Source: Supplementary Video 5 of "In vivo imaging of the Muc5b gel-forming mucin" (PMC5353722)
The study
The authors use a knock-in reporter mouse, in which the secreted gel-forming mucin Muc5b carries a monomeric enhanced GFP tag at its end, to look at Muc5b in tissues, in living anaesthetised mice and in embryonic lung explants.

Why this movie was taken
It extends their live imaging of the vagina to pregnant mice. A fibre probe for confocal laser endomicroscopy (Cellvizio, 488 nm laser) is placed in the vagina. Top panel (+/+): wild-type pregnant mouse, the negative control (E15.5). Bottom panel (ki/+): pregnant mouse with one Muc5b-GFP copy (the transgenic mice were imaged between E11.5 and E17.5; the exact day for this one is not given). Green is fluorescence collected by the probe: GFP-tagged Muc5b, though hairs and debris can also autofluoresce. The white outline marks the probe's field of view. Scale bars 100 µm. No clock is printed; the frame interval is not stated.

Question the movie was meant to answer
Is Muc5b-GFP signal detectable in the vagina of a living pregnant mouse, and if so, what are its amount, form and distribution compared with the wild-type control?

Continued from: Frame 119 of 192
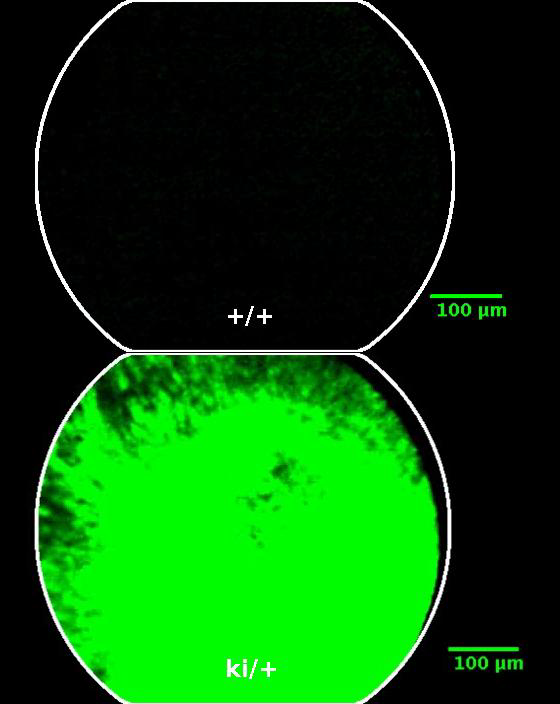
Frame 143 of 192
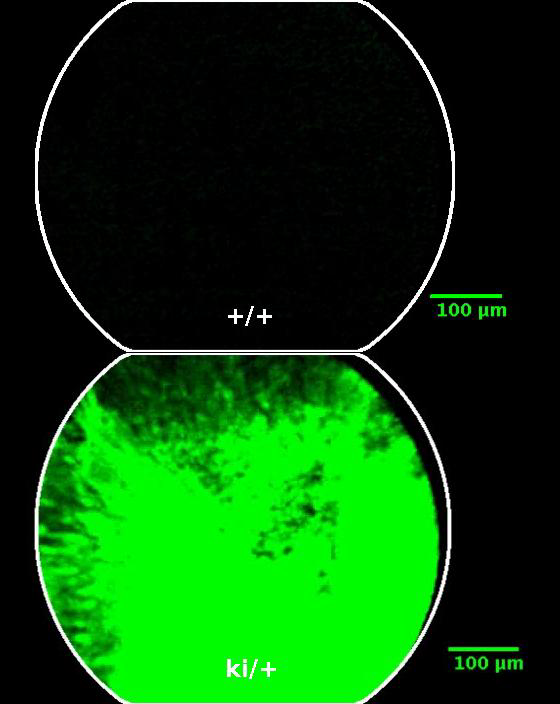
The Muc5b gel keeps sliding toward the upper margin, by roughly 200–250 µm over the interval, and toward the clefted flank. As it travels, mottled, thinner mucus from the centre is carried into the upper band. The band becomes strongly streaked, then dims and deepens to roughly 100–150 µm, so the earlier return of thick gel there was temporary. Late on, a mottled tongue reaches nearly 200 µm into the deposit. On the adjoining flank, dark clefts alternate with bright strands more clearly.

In both bands the streaks point inward from the margin, roughly along the local direction of travel, so strands drawn out by shear are a likely explanation. In other soft, sticky materials, fluid or air entering as a layer is peeled away also makes such fingers, and partial detachment remains a guess. A thick ridge persists between the bands beside the stuck dark body, evidence that the loss is local rather than general bleaching.

Rounded bright specks, about 10 µm across, appear briefly in the thinned band. They could be dense mucin or Muc5b-containing surface cells, but cannot be told apart here. The first central patch merges with the upper band, and new mottling then opens behind it and spreads to over 100 µm, again fitting uneven thickness in moving gel. The wild-type vagina shows a faint haze for four frames, so background autofluorescence remains minor.

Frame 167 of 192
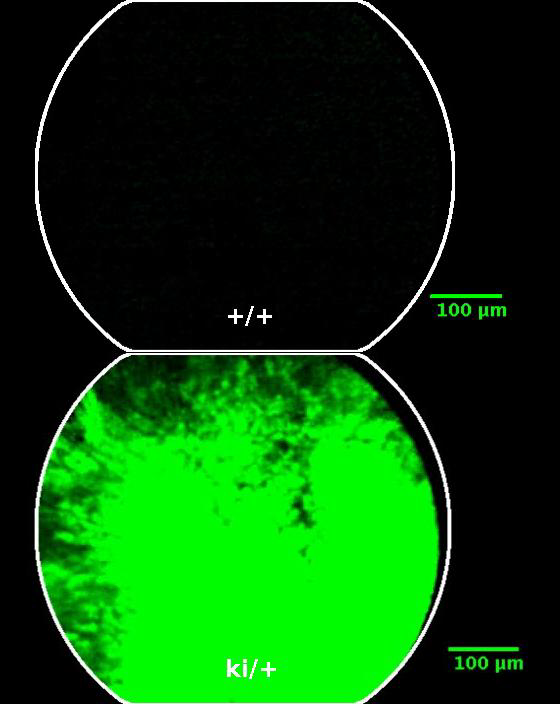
The Muc5b gel keeps sliding across the probe in the same direction, but slows markedly. The mottled patch inside the deposit keeps recognisable dark gaps and travels about 90 µm toward the upper margin and about 30 µm toward the clefted flank, with more than half of that shift in the first third of the interval and only a few micrometres per frame afterwards. The mottled tongue moves the same way and merges into the upper band, so it is probably a thin region carried in the gel.

The ridge's outer end and the small dark body beside it stay put, so gel stuck to the tip is probably being sheared against moving mucus, driven by slow probe drift or wall movement.

Texture inside the bands moves too, yet gel travels toward both without filling them. Only the middle of the upper band brightens, while mottling extends along the opposite upper shoulder and the clefts become patchier. Mucus therefore dims as it reaches the margins, probably because it thins or loses contact there, with weaker light collection perhaps contributing. Bleaching during the crossing would be expected to deepen the bands as the gel slows, which is not evident. The wild-type vagina remains almost dark.

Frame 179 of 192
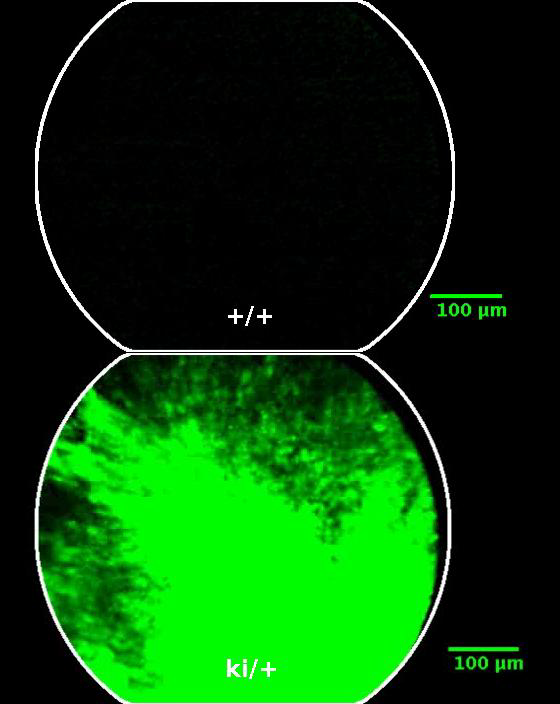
The Muc5b gel almost stops, then surges past the probe in the same direction as before. For the first few frames its texture moves less than about 10 µm; over the rest it travels about 120 µm toward the upper margin, and on the clefted flank also about 60 µm outward. As it accelerates, the upper band dims and the mottled patch breaks up and joins it, leaving a thinned zone that slopes to roughly 250 µm deep at its far side.

In the final two frames, the border of the mottled zone shifts about 45 µm away from the clefted flank, whose band deepens inward by about 50 µm lower down. Texture that can still be followed keeps moving upward and toward that flank, so these border shifts are not a reversal of the slide. More probably, new regions of thin or poorly contacting mucus arrive from upstream as the gel is stretched.

Thinning that increases when the gel speeds up suits dragging and partial lift-off by probe or wall movement, and argues against bleaching, which should be worse while gel lingers. The ridge keeps its outer tip but broadens inward, which suits gel held there by adhesion. The wild-type vagina remains almost dark.

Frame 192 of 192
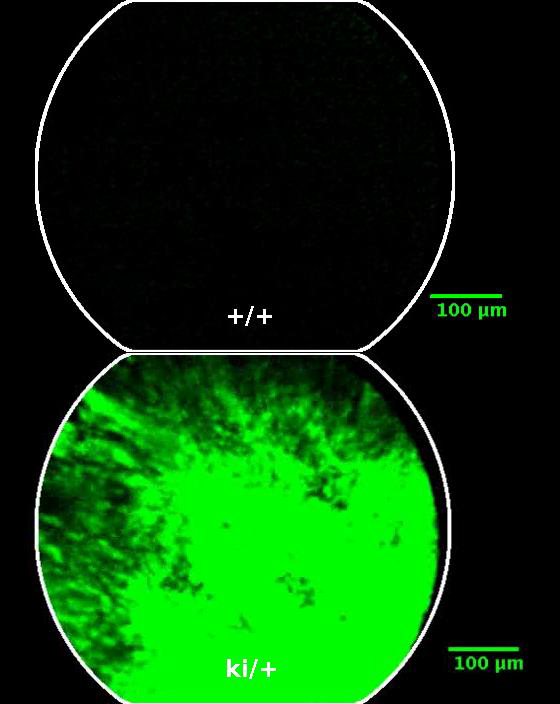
The Muc5b gel races past the probe, at up to about 30 µm per frame, then slows by about half. It travels some 260–290 µm toward the upper margin, and its course turns increasingly toward the clefted flank, where it moves about 160 µm outward. The upper mottled tongue's border first shifts about 60 µm away from that flank and later returns, but the texture keeps streaming one way, so new thin and thick regions are being carried through rather than the gel swinging back. The flank's band deepens from about 100–135 µm to nearly 200 µm over much of its height, then its darkest area partly refills with bright strands as the slide slows. The tongue shortens as saturated mucus arrives on the upper far shoulder.

The ridge's outer tip stays put, but its inner part splits and dims, probably as adhered mucus is sheared against moving gel. Late on, dark specks and clusters open in the saturated centre and shift together toward the upper margin and flank, so they travel with the mucus. Local thinning is likely, though slight lifting or bleaching could also unmask unevenness hidden by saturation.

The wild-type vagina remains almost dark. Muc5b is therefore readily detected here as abundant, patchy, cohesive gel, but saturation prevents quantification and its secreting cells were not identified.

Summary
Muc5b is a secreted mucin that hydrates into a viscoelastic gel. In women, a cervical mucus plug helps protect the pregnant uterus; in mice the vaginal epithelium itself makes Muc5b, and a mouse plug has not been examined (PMC7663572). In the knock-in mouse, Muc5b-GFP is already present as a strand 20–40 µm wide with separate clumps (frame 1), then as broad masses and a nearly continuous pool (frames 2–3). Part of this clears (frames 4–5). Thick gel then surrounds a dim space about 400 µm across (frame 8), which moves, deforms and merges with a neighbouring pocket (frames 26–27), and shrinks as gel closes over it (by frame 47). The deposit persists to frame 192, but its saturated area falls from about 94% to about 44% of the field as mottled, streaked zones spread from two margins. From about frame 84 the gel begins to slide past the tip toward those margins, in surges and pauses but without reversing; from frames 95 to 192 it travels roughly 950 µm toward the upper one, more than a field width. The frame interval is unknown, so these events cannot be timed in seconds.

Most changes are too abrupt for secretion or breakdown. Probe or wall movement probably pushes, shears and thins existing mucus, some of which sticks to the tip. Neither secretion nor a secreting cell was identified.

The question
The movie answers this partly. Detection is clear: strong signal fills much of the knock-in field in most frames shown (for example 3, 22, 95 and 192), while the wild-type field stays almost dark, with only a very faint background that is highest in the first twenty or so frames and returns briefly at frames 138–141. Form and distribution are shown locally: strands and clumps (frame 1), thick gel enclosing pockets (frames 8 and 22) and mottled, streaked margins (frames 95 and 192), beside nearly empty areas early on. Because mucus sticks to and slides past the tip, these patterns need not map its place on the vaginal wall. Amount is answered only as far more than control, because saturation hides differences within the gel. One animal per genotype, an unstated knock-in day and a moving probe prevent conclusions about pregnancy stage, variation between mice or coverage of the whole vagina.

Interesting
1. Rounded pockets with thin dark rims persist in the gel, and a septum survives deformation (frames 8–26) but is gone in frame 27, when one rim encloses both compartments. This merging favours trapped air or fluid over shed epithelium, with moderate confidence; such pockets would make local mucus coverage discontinuous. Fluid-phase and membrane dyes, or rapidly frozen sections, could identify their contents.

2. The marginal gel splits into inward-pointing strands and clefts (frames 95–192) that lie roughly along the direction of sliding, and the thinned zones grow when the slide speeds up (frames 171–184). This suggests cohesive mucin drawn out and partly lifted by shear, with moderate confidence because contact and light collection also vary. Controlled probe displacement, unsaturated imaging and rheology of collected mucus, with and without disulfide reduction, would test it.

3. Some material stays fixed while the gel moves around it: a film trace (frames 11–22), specks and small clusters (frames 20–22), and a small dark body (frame 14 to the end). I am confident it does not travel with the gel, and it is probably stuck to the tip, but its composition is unknown: mucin, mucin-coated cells or debris. Recording probe position, then staining material washed from the tip for Muc5b, nuclei and membranes, would show whether Muc5b adheres selectively and carries epithelial cells with it.

